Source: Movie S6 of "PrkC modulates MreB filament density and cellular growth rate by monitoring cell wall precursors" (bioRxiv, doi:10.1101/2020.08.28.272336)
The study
The authors image the cell wall synthesis machinery in live, rod-shaped B. subtilis cells in different media and vary the supply of the wall precursor lipid II, comparing this with single-cell growth rate.

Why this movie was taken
MurAA is the first enzyme of the lipid II precursor pathway. Its gene was put under a xylose-inducible promoter, so more xylose means more MurAA. White signal is MreB-mNeonGreen, which reports MreB, a protein that forms short membrane-associated filaments. Imaging is TIRF-SIM (the surface of the cell near the coverslip), 1 s between frames, 100 ms exposures; no clock or scale bar is visible. Six panels, left to right: CH (rich medium) WT, 0.5 mM, 1 mM and 10 mM xylose; then maltose (S750 minimal medium, slower growth) WT and 30 mM xylose. WT means murAA under its native control. The medium label is printed only on each WT panel; the panels after it presumably share that medium.

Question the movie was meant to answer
Does the level of MurAA affect the density or the movement of MreB filaments, in rich and in poor medium?

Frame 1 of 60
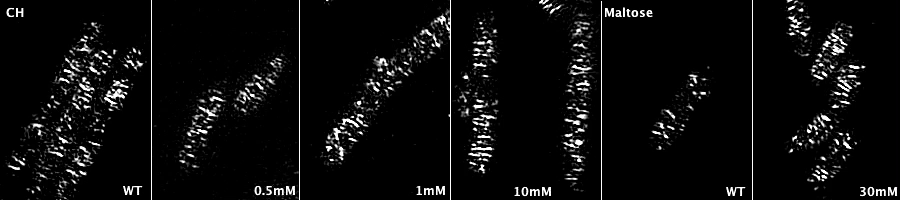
These B. subtilis cells hold their rod shape with a peptidoglycan wall that they lengthen by inserting new strands around the circumference. MreB filaments lie on the inner face of the membrane and, from other work, align with the direction of greatest membrane curvature (PMC5854468) and guide Rod complexes, which contain the strand polymerase RodA and the class B transpeptidases PBP2a and PbpH. Synthesis by those enzymes pushes the filaments around the cell, so directional MreB motion reports active wall insertion. The enzymes consume lipid II, whose pathway MurAA opens by committing UDP-GlcNAc to wall precursor. Varying MurAA therefore tests whether precursor supply sets how many filaments form or move, or how fast they go.

At the start, every strain has MreB assembled into many short, separate filaments along the cell body. In the close-up of WT cells in CH, most lie roughly across the long axis, as circumferential synthesis requires. Filaments look dimmer at 0.5 mM and brighter and closely stacked at 10 mM, but the number of separate MreB structures per cell area is within about a tenth in all four CH strains. In maltose, WT carries clearly fewer per area, by more than a third, than the 30 mM cells. That hints at more filaments with more MurAA in the poor medium only, from very few cells. One frame cannot show which filaments are moving.

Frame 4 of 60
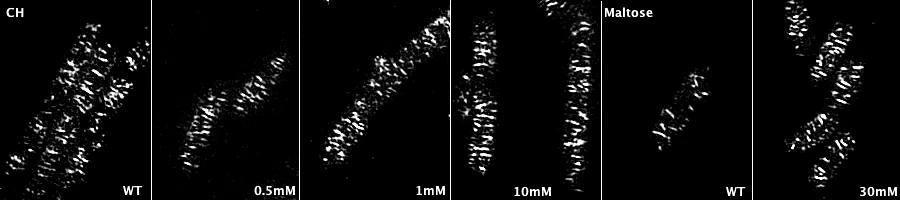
Filaments persist as discrete structures and shift only slightly over these three seconds, which fits slow, synthesis-driven travel; from other work MreB moves at tens of nanometres per second. The clearest case is in the WT cells in CH: a transverse filament near one flank advances toward that edge frame by frame and ends up shorter and more compact. It is probably travelling around the cylinder and starting to leave the thin TIRF layer, though partial disassembly would look similar.

Other bright WT filaments barely change position, while neighbours brighten, dim or change outline. Some of that is probably SIM noise, so I would not call it assembly or turnover.

Every MurAA condition, in both media, keeps its largely transverse filament pattern, and the apparent density differences hold. Three seconds is too short to compare speeds or the moving fraction, and too short for visible elongation of the cells.

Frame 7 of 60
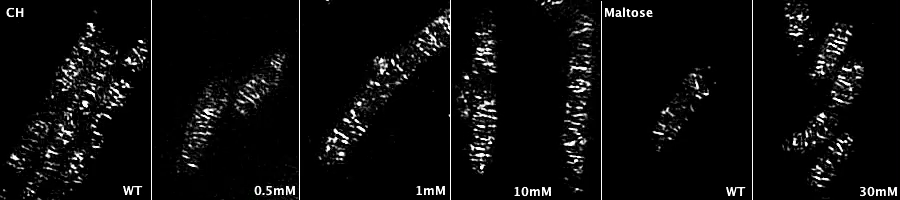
MreB filaments in the WT cells in CH are now clearly travelling, and toward both flanks. Several transverse filaments advance frame by frame along their own long axes toward one flank, while others in the same cells move the opposite way, each by roughly a fifth of a cell width in three seconds. Steady motion along the filament axis is what circumferential strand insertion should produce, and opposite directions side by side fit Rod complexes working independently. A nearby filament barely moves, so speeds differ within one cell, probably because not every filament is coupled to an actively synthesizing enzyme.

Next to them, a group of oblique filaments gives way to one compact bright focus that persists. Filaments may have met, crossed or bundled there, but signal overlap below the resolution limit could look the same.

Motion is not confined to WT. In a 0.5 mM cell, two filaments near one end creep toward the same flank, so wall insertion runs at low murAA induction too. Its faint, regular stripes are probably partly SIM reconstruction of weak signal, so they are poor evidence about density.

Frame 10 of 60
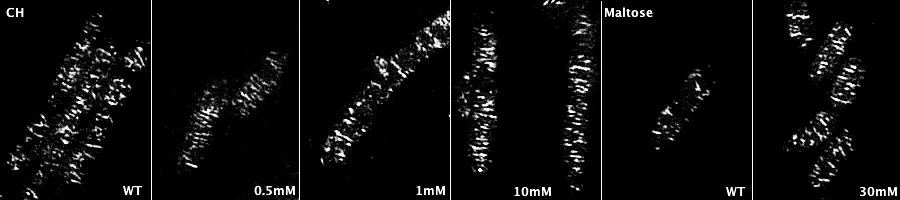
MreB filaments keep moving around the circumference of the WT cells in CH, and some now appear to be coming into view from a cell's side. Near one flank, a small spot lengthens into a transverse filament over three seconds. Its inner end advances across the cell while its outer end stays at about the same place, as expected if a filament is travelling around the cylinder into the thin TIRF layer. A neighbour's inner end also advances steadily, then the filament is suddenly about twice as long. Subunit addition, or a second filament lining up end to end, could look the same.

The compact focus I noted earlier loosens into several short filaments, which favours transient crossing or overlap over a stable bundle. A curved filament at the flank hardly moves, so active and stalled filaments still coexist.

The 1 mM cells also show insertion running in both directions: two filaments cross toward opposite flanks at roughly a fifteenth of a cell width per second, much like those in WT.

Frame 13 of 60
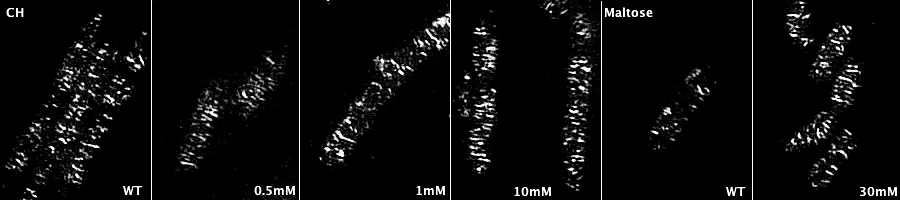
MreB filaments in the WT cells in CH are travelling around the circumference in both directions, even along one flank. One transverse filament keeps its outer end at the cell edge while its inner end moves steadily outward, so it shortens second by second, as expected if it is passing over the side and out of the TIRF layer. A little further along the same flank, a long filament moves inward. It lengthens at first as its inner end advances, then its outer end follows at nearly constant length, which favours a filament arriving around the cylinder over continuing subunit addition. Opposing motion fits Rod complexes inserting strands independently, each moving along its own filament.

A long filament in the neighbouring cell also shortens, mostly from one end; exit from the layer and partial disassembly both remain possible.

In maltose, the 30 mM cells carry movers as well: one filament is part-way through a crossing of most of its cell's visible width, at about a fifteenth of that width each second. No strain changes density beyond frame-to-frame flicker.

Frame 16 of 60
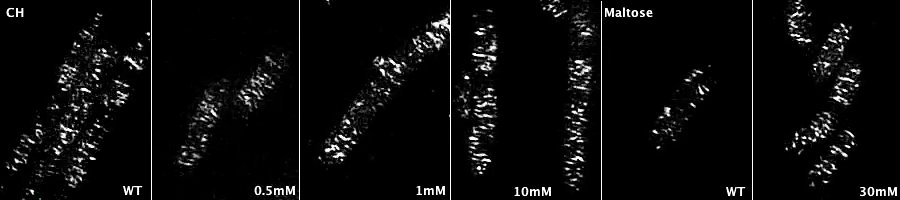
MreB filaments in the WT cells in CH keep travelling around the circumference. The clearest is a transverse filament in the middle of the cell cluster. Its leading end runs ahead for two seconds, so it briefly lengthens, while its trailing end follows in small, regular steps. Both ends therefore advance along the filament's own axis, as expected if insertion of new strands is pushing it. The uneven leading end may reflect a change in brightness or a second filament lining up, as much as true speed.

Near the flank of a neighbouring cell, the long filament that had been moving inward now shortens from its outer, trailing end while its leading end hardly advances. A front that has stalled while the rear catches up, loss of subunits at the rear, or two overlapping filaments sliding together could each do this; exit over the side would not, because the filament lies inward of the flank it came from.

In the maltose WT cell, one bright focus stays in place while a short filament next to it creeps inward from the flank, by less than a tenth of a cell width in three seconds. Wall insertion therefore runs in poor medium, apparently slowly, with immobile MreB beside it.

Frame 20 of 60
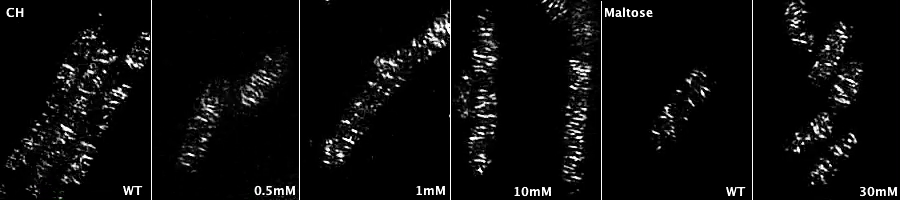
MreB filaments in the WT cells in CH show travel and arrest only fractions of a micrometre apart, so synthesis is probably regulated or limited at individual Rod complexes. A short transverse filament waits for about a second, then its front advances and its rear follows. It covers very roughly a fifth of a cell width toward the flank, compatible with the tens of nanometres per second known from other work. Nearer the same side, another filament shortens steadily from its inner end while its outer end stays near the cell edge, again fitting exit from the TIRF layer.

A long filament in the adjacent cell stays in place throughout, perhaps lacking an active synthase. A bright structure in the outermost cell also holds still, then looks like several short pieces in the last second. Separation of overlapping filaments is likelier than one filament being severed.

The 0.5 mM cells keep inserting wall: a filament in one cell and another in its neighbour travel in opposite directions, each by roughly a fifth to a quarter of a cell width in four seconds. No strain shows a sustained density change.

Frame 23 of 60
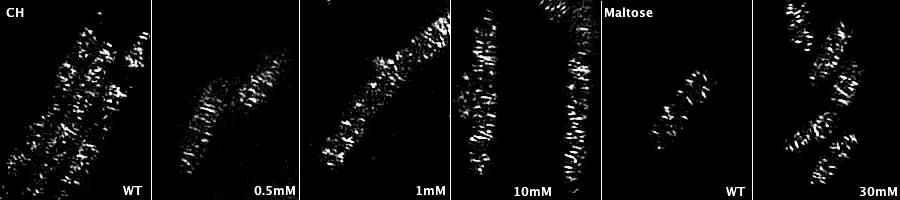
MreB filaments in the WT cells in CH are still being carried over the cell's side, and one departure is nearly complete here. A short transverse filament at the outer flank shrinks second by second from its inner end while its outer end stays at the edge, until only a faint remnant is left. That order is expected when a filament slides around the cylinder out of the TIRF layer; disassembly from the inner end remains possible. Slightly further along the same cell, a thinner filament advances outward at both ends, so ongoing insertion is probably driving it.

In a neighbouring cell, a long oblique filament holds its position but looks thinner, so it may lack an active synthase. Another long filament shortens and separates into two pieces in the last second, more likely uneven signal or overlapping filaments parting than severing.

In maltose, MreB travels with either murAA level, but not equally fast in the filaments that can be followed: one at 30 mM covers about a sixth of a cell width in these three seconds, one in the WT cell less than half of that. Density shows no sustained change.

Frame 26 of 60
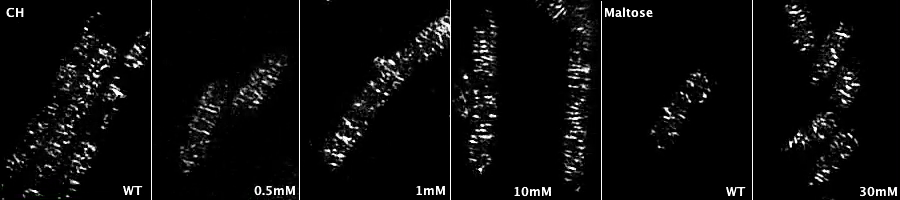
In the WT cells in CH, MreB filaments keep being carried over the cell's side while others next to them stay put. Near the outer flank, a transverse filament looks shorter after a second, then its remaining short piece lies nearer the edge. Its inner end has moved outward throughout, which fits synthesis-driven travel out of the TIRF layer, with some loss of length or signal. Just beyond it, the brightest MreB structure barely shifts, probably several overlapping filaments, some perhaps without an active synthase.

In the same cell, a short transverse filament brightens in place over two seconds where there was little signal. It could be arriving around the cylinder or assembling locally.

The long oblique filament in the neighbouring cell gives way to several short, more transverse pieces, so it was probably overlapping filaments rather than one stalled polymer as I suggested earlier. Two small flank spots fade and return almost in place, a warning against reading brief dimming as disassembly.

The inducible strains and maltose WT show no sustained density change.

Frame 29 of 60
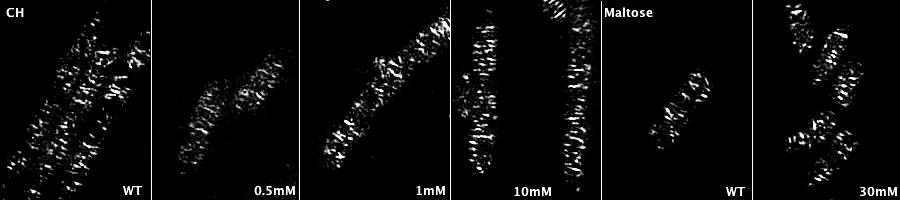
MreB filaments in the WT cells in CH keep moving around the circumference in opposite directions as close neighbours, which favours independently working Rod complexes over any cell-wide drive. In the sparsely labelled stretch of the outermost cell, one short filament steps inward by similar small amounts each second. The one beside it shifts slightly outward and then nearly stops. Further along that flank, another short filament slips outward, dims and is lost, probably leaving the TIRF layer, although disassembly could look the same.

The brightest structure, which I suspected was several overlapping filaments, now resolves into stacked, roughly parallel transverse filaments, supporting that reading. Near it, a short filament roughly doubles in length as its outer end advances and its inner end stays put. Subunit addition or end-to-end alignment is possible, but a faint streak in line with it suggests that SIM reconstruction contributes.

The inducible strains and maltose WT keep their transverse patterns, with no sustained density change.

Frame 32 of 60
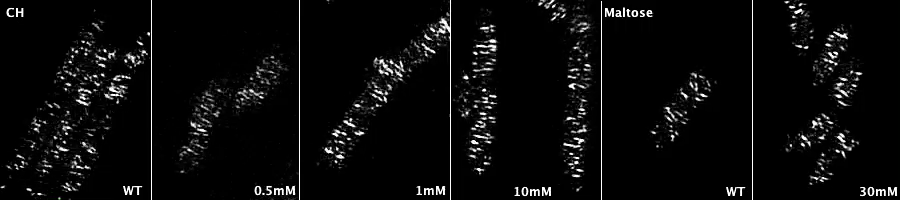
Wall insertion runs in both directions in the 1 mM xylose cells, where murAA is under inducible control. One MreB filament in the denser region moves toward one flank by very roughly a quarter of a cell width in three seconds, while another, further along the chain, moves toward the opposite flank at a similar pace. Both belong to crossings of much of the visible cell surface, which fits processive insertion better than a change of identity between neighbours.

Near the second filament, pieces lying in line become longer transverse structures. End-to-end alignment explains this better than rapid subunit addition. Two bright MreB spots in the same chain stay put, so immobile and driven filaments share a cell at this induction.

At 10 mM, MreB travels too: one filament has left a flank and crosses inward by about a quarter of a cell width, and another comes in from the opposite flank more slowly. The foci in the dim neighbouring cell all stay fixed, so that cell may be inactive. These few examples cannot rank speeds or moving fractions, and density shows no sustained change.

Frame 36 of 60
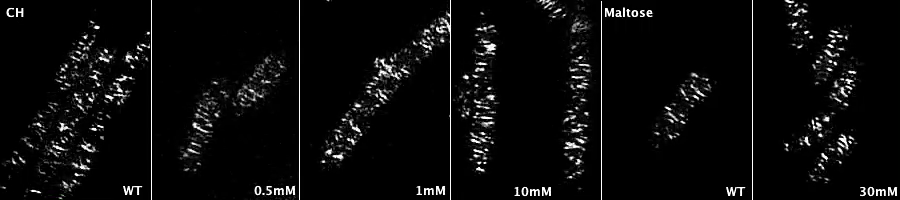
In the WT cells in CH, MreB filaments seem to follow separate circumferential tracks, so neighbouring Rod complexes can insert strands side by side. In the sparse stretch of the outermost cell, a short filament near the flank moves inward slowly at first, then faster. A second one, deeper in the cell, moves outward at the same time, by roughly a fifth of a cell width in the last three seconds. They look nearly joined for a moment, but at the end they lie on slightly offset lines, so they are probably passing each other in opposite directions rather than meeting end to end.

In the middle of the cluster, an oblique filament comes into view and advances along its own axis for two seconds. The bright stack beside it breaks into shorter pieces within a second, more likely changing overlap or reconstruction than disassembly.

A paired, loop-like MreB structure at the flank stays put throughout, perhaps two filaments without active synthases. At 10 mM, a bright flank focus also holds still for three seconds, while a filament just beyond it travels inward. Density shows no sustained change with MurAA level in either medium.

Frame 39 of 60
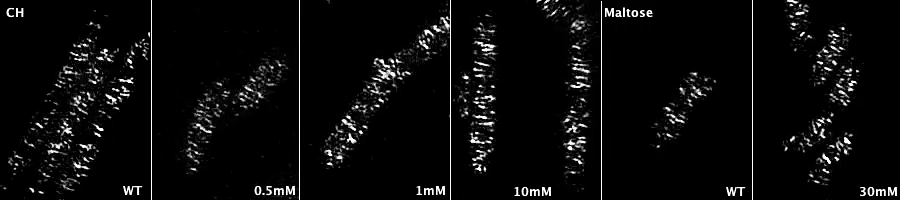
In the WT cells in CH, Rod complexes on the outermost cell are probably inserting strands in opposite directions on tracks side by side. At its flank a faint MreB spot brightens, lengthens into a short filament and moves inward in nearly equal steps each second. The pace is roughly a twentieth of a cell width per second, compatible with known MreB speeds, and it fits a filament carried around the cylinder into the TIRF layer. Just beside it, one filament slides outward while its neighbour shifts inward. They end as one oblique structure, more likely overlap in passing than joining.

The loop-like structure at the same flank stays put but opens into roughly parallel filaments, supporting my reading of a stalled pair. An oblique filament in the cluster's middle breaks into spots and then looks continuous again, so that break was not severing.

At 10 mM, the bright flank focus I called still gives way to stacked transverse filaments, so it was probably several overlapping ones. MreB density shows no sustained change in any strain.

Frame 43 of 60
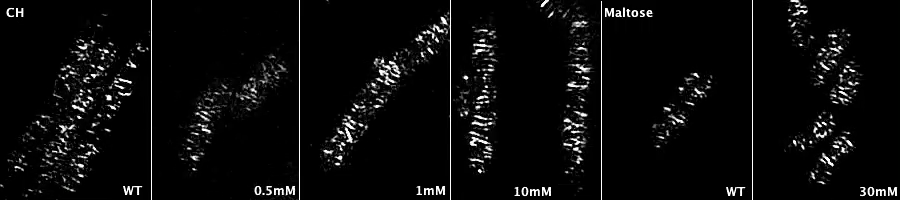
Wall insertion is active at the highest induction, with MreB at 10 mM xylose travelling in both directions. In the larger cell, two neighbouring compact spots advance toward the same flank, each by roughly a quarter of a cell width in three to four seconds, compatible with known MreB speeds. In the other cell, filaments cross from each flank, and two that have travelled the width since leaving one side now reach the other. Farther along the larger cell, a transverse filament shortens as its inner end moves toward a flank, fitting passage out of the TIRF layer. Another filament nearby holds its place, so driven and stalled filaments coexist at high MurAA.

In the 1 mM cells, a spot appears at one flank and moves inward for three seconds, lengthening slightly, probably a filament arriving around the cylinder; the filament beside it hardly moves once it is distinct.

Directional motion therefore occurs at native, 0.5 mM, 1 mM and 10 mM murAA expression in CH. Density shows no sustained change.

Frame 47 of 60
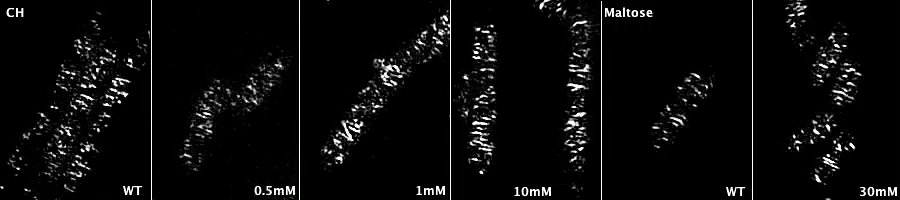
MreB filaments in the outermost WT cell in CH show insertion running in the same direction on two nearby tracks while their neighbours stand still. A long transverse filament slides inward from the flank by roughly a fifth of a cell width in four seconds. Both ends advance, which fits travel driven by synthesis, and it slows in the last second. Its inner end gains extra length, perhaps from a second filament lining up. A shorter filament a little further along moves inward in small, regular steps. The long filament on the other side and the compact focus between the two movers barely shift, so these two probably lack active synthases.

In the middle of the cluster, a filament lengthens inward while its outer end stays near the cell edge, as expected if it is arriving around the cylinder. A long filament beside it breaks into pieces, more likely overlap than severing.

At 1 mM, a zigzag of oblique filaments holds its place, and at 10 mM so does the focus in the dim neighbouring cell. Density shows no sustained change in any strain.

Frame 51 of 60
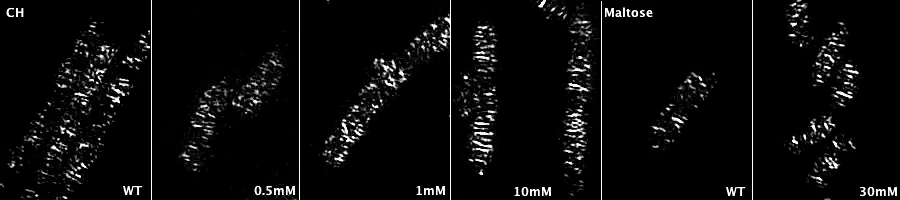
Rod complexes in two adjacent WT cells in CH are driving MreB in opposite directions. In the middle of the cluster, a long transverse filament moves away from the outermost cell, both ends advancing by very roughly a fifth of a cell width in four seconds at nearly constant length. That fits synthesis-driven travel better than growth at one end.

In the outermost cell, the long flank filament shortens from its inner end while its outer end barely moves, probably as it passes out of the TIRF layer; partial disassembly remains possible. The shorter filament beside it slides outward, its leading end slowing near the edge as its trailing end catches up. The next long filament stays almost in place, so active and stalled filaments still lie side by side.

At 1 mM, the zigzag I called stationary gives way to shorter pieces, so it was probably a transient overlap. At 10 mM, the focus in the dim neighbour remains fixed. No strain shows a sustained density change.

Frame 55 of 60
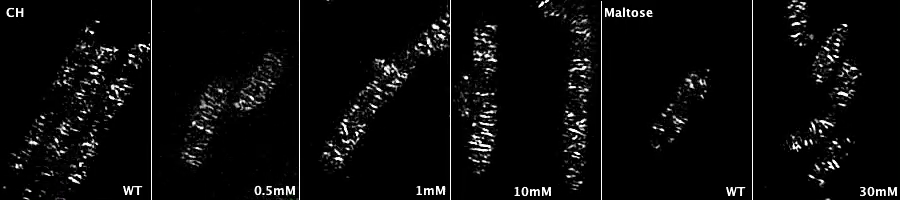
Rod complexes on the outermost WT cell in CH are probably inserting strands toward each other from opposite directions. A compact MreB spot moves inward from the flank in nearly equal steps, very roughly a quarter to a third of a cell width in four seconds. That is the same order as known MreB speeds. A second spot beside it also moves inward but slows over the last two seconds.

Facing them, a transverse filament waits for about two seconds, then moves outward, its front first and its rear following. By the end it nearly meets the inward spot in a crowded patch, probably passing alongside rather than joining. Two long parallel filaments further along hardly shift, so a start, a slowdown and an apparent stall occur within one cell under one precursor supply. That suggests local control of each complex, perhaps by synthase binding.

On the cluster's far flank, a spot also moves inward and lengthens, as if arriving around the cylinder.

At 10 mM, the dim neighbour's focus stays fixed. Density shows no sustained change in either medium.

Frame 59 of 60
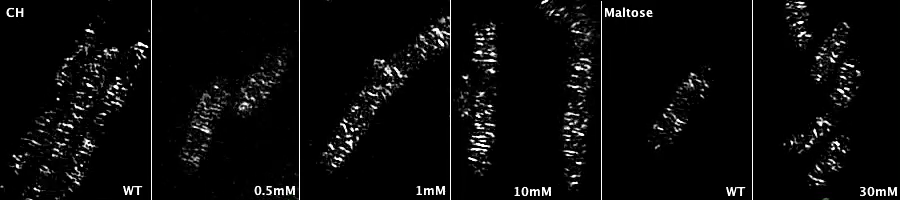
MreB in the outermost WT cell in CH is still being driven around the circumference by insertion. An isolated transverse filament moves inward from the flank by very roughly a quarter of a cell width in four seconds, with a slightly uneven pace and little change in length. Just beside it, a filament near the edge hardly shifts, so active and probably stalled complexes remain close neighbours.

The crowded, partly linked MreB patch further along resolves into stacked, roughly parallel filaments, favouring overlap over joining. In the adjacent cell, a tangled group likewise separates into two transverse filaments, the lower of which stays put for the last two seconds.

MreB also travels at 0.5 mM, where one filament near a cell end completes a crossing of most of the visible width, and in both maltose strains. At 10 mM, the dim neighbour's foci remain fixed. Across nearly a minute, directional motion appeared at every murAA level in both media, so it does not require native control. In CH typical movers cover about 6-7% of a cell width per second at every level, in no order with xylose. The maltose WT cell is slower, about 3%, and the 30 mM cells lie between, but one WT cell cannot separate MurAA from cell-to-cell variation.

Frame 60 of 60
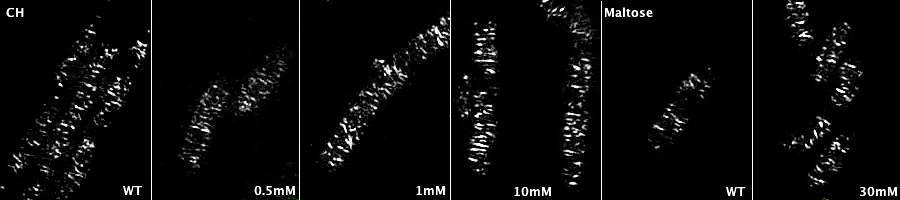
MreB filaments in the WT cells in CH mostly hold their places over this last second, as expected when insertion moves a filament by only tens of nanometres in that time. A long transverse filament in the middle cell and an isolated spot at the flank of its neighbour barely shift, but one more second cannot tell a stalled complex from a slow one. Another long filament in the middle cell now appears as two pieces in line, and a linked pair lower down as two parallel filaments. Both changes are too abrupt for strand insertion, so overlap or SIM reconstruction is likelier than severing.

The other strains keep their transverse filaments. Over the minute, detectable filaments per cell area stay about level at 0.5, 1 and 10 mM and in maltose WT. They fall by about a fifth in WT in CH and at 30 mM while their signal drops by more than a quarter, so bleaching or focus explains this better than disassembly. The CH strains end with similar filament numbers, while maltose WT still has fewer than 30 mM. With few cells, that suggests but does not show that MurAA limits filament number in the poor medium.

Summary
B. subtilis lengthens its cylindrical wall through Rod complexes that insert peptidoglycan strands around the circumference. From other work, this synthesis consumes lipid II and pushes MreB filaments along, at about 41 nm/s in one study (PMC11208587), so directional MreB motion reports active insertion. From 0 to 59 s, every strain kept many short, mostly transverse filaments. In all six panels, filaments travelled around the cell from the first seconds, in both directions, and often across most of the visible width, beside filaments that hardly moved. A crossing took roughly 10-20 s in CH and 30 s or more in the maltose WT cell. At the flanks filaments appeared to enter and leave the TIRF layer. Detectable filaments stayed about level except in WT in CH and at 30 mM, where they fell by about a fifth while the signal dropped by more than a quarter, probably from bleaching or focus. Most abrupt joining and splitting was probably overlap or SIM reconstruction.

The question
The movie answers partly. For density, filaments look dimmer at 0.5 mM and brighter at 10 mM, but their number per cell area is similar in all four CH panels. In maltose, 30 mM cells carry about 1.25 to 1.5 times as many per area as the lone WT cell (frames 1-10 and whole movie), and more than one and a half times as many movers. This suggests that extra MurAA raises filament number in the poor medium only; one WT cell and unknown display contrast prevent a firm conclusion. For movement, directional filaments occur at 0.5 mM (frames 4-18, 18-29, 46-60), 1 mM (2-12, 27-39), 10 mM (27-41), maltose WT (1-20, 11-34) and 30 mM (2-18, 19-40), so motion does not require native murAA control. Typical movers in CH cover about 6-7% of a cell width per second, in no order with xylose, so no MurAA effect on speed shows there. They cover about 3% in maltose WT and 5-6% at 30 mM, where the slowest cell approaches the WT value, so a MurAA effect on speed in maltose stays open. The study's movie of WT cells in several media also shows slower filaments in its maltose panel than in CH.

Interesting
1. Neighbouring filaments in one cell move in opposite directions in every panel (for example WT in CH, frames 33-43, where two pass on adjacent tracks). Earlier work also found complexes moving independently of close neighbours (PMC5854468). I am confident of the motion. In some places a filament reaches a flank and one returns along the same line (10 mM, around frames 12, 30 and 45). Reversal is possible, since other work found that opposing synthases on one filament cause reversals and pauses (PMC11208587), but a second filament could look the same. Tracking sparsely labelled MreB in vertically held cells at each MurAA level would tell.

2. Filaments wait, start or slow beside others that keep moving (frames 16-20, 51-55). Since they share one cell's lipid II pool, local control, such as synthase binding, is likely; in other work lower RodA lengthened pauses (PMC11208587). Confidence is moderate, as overlap can mimic pauses. Two-colour single-molecule imaging of MreB with RodA or PBP2a, while titrating each enzyme, would test this.

3. Several foci in the dim cell beside the 10 mM cell stay fixed for the whole movie, and two bright spots in the otherwise active 1 mM chain also stay put, apart from slow drift of the chain. The dim cell may be inactive as a whole, while the 1 mM spots must be locally immobile MreB. I am confident they stay put, but not why. Longer imaging with a growth measurement and a viability dye would separate these.

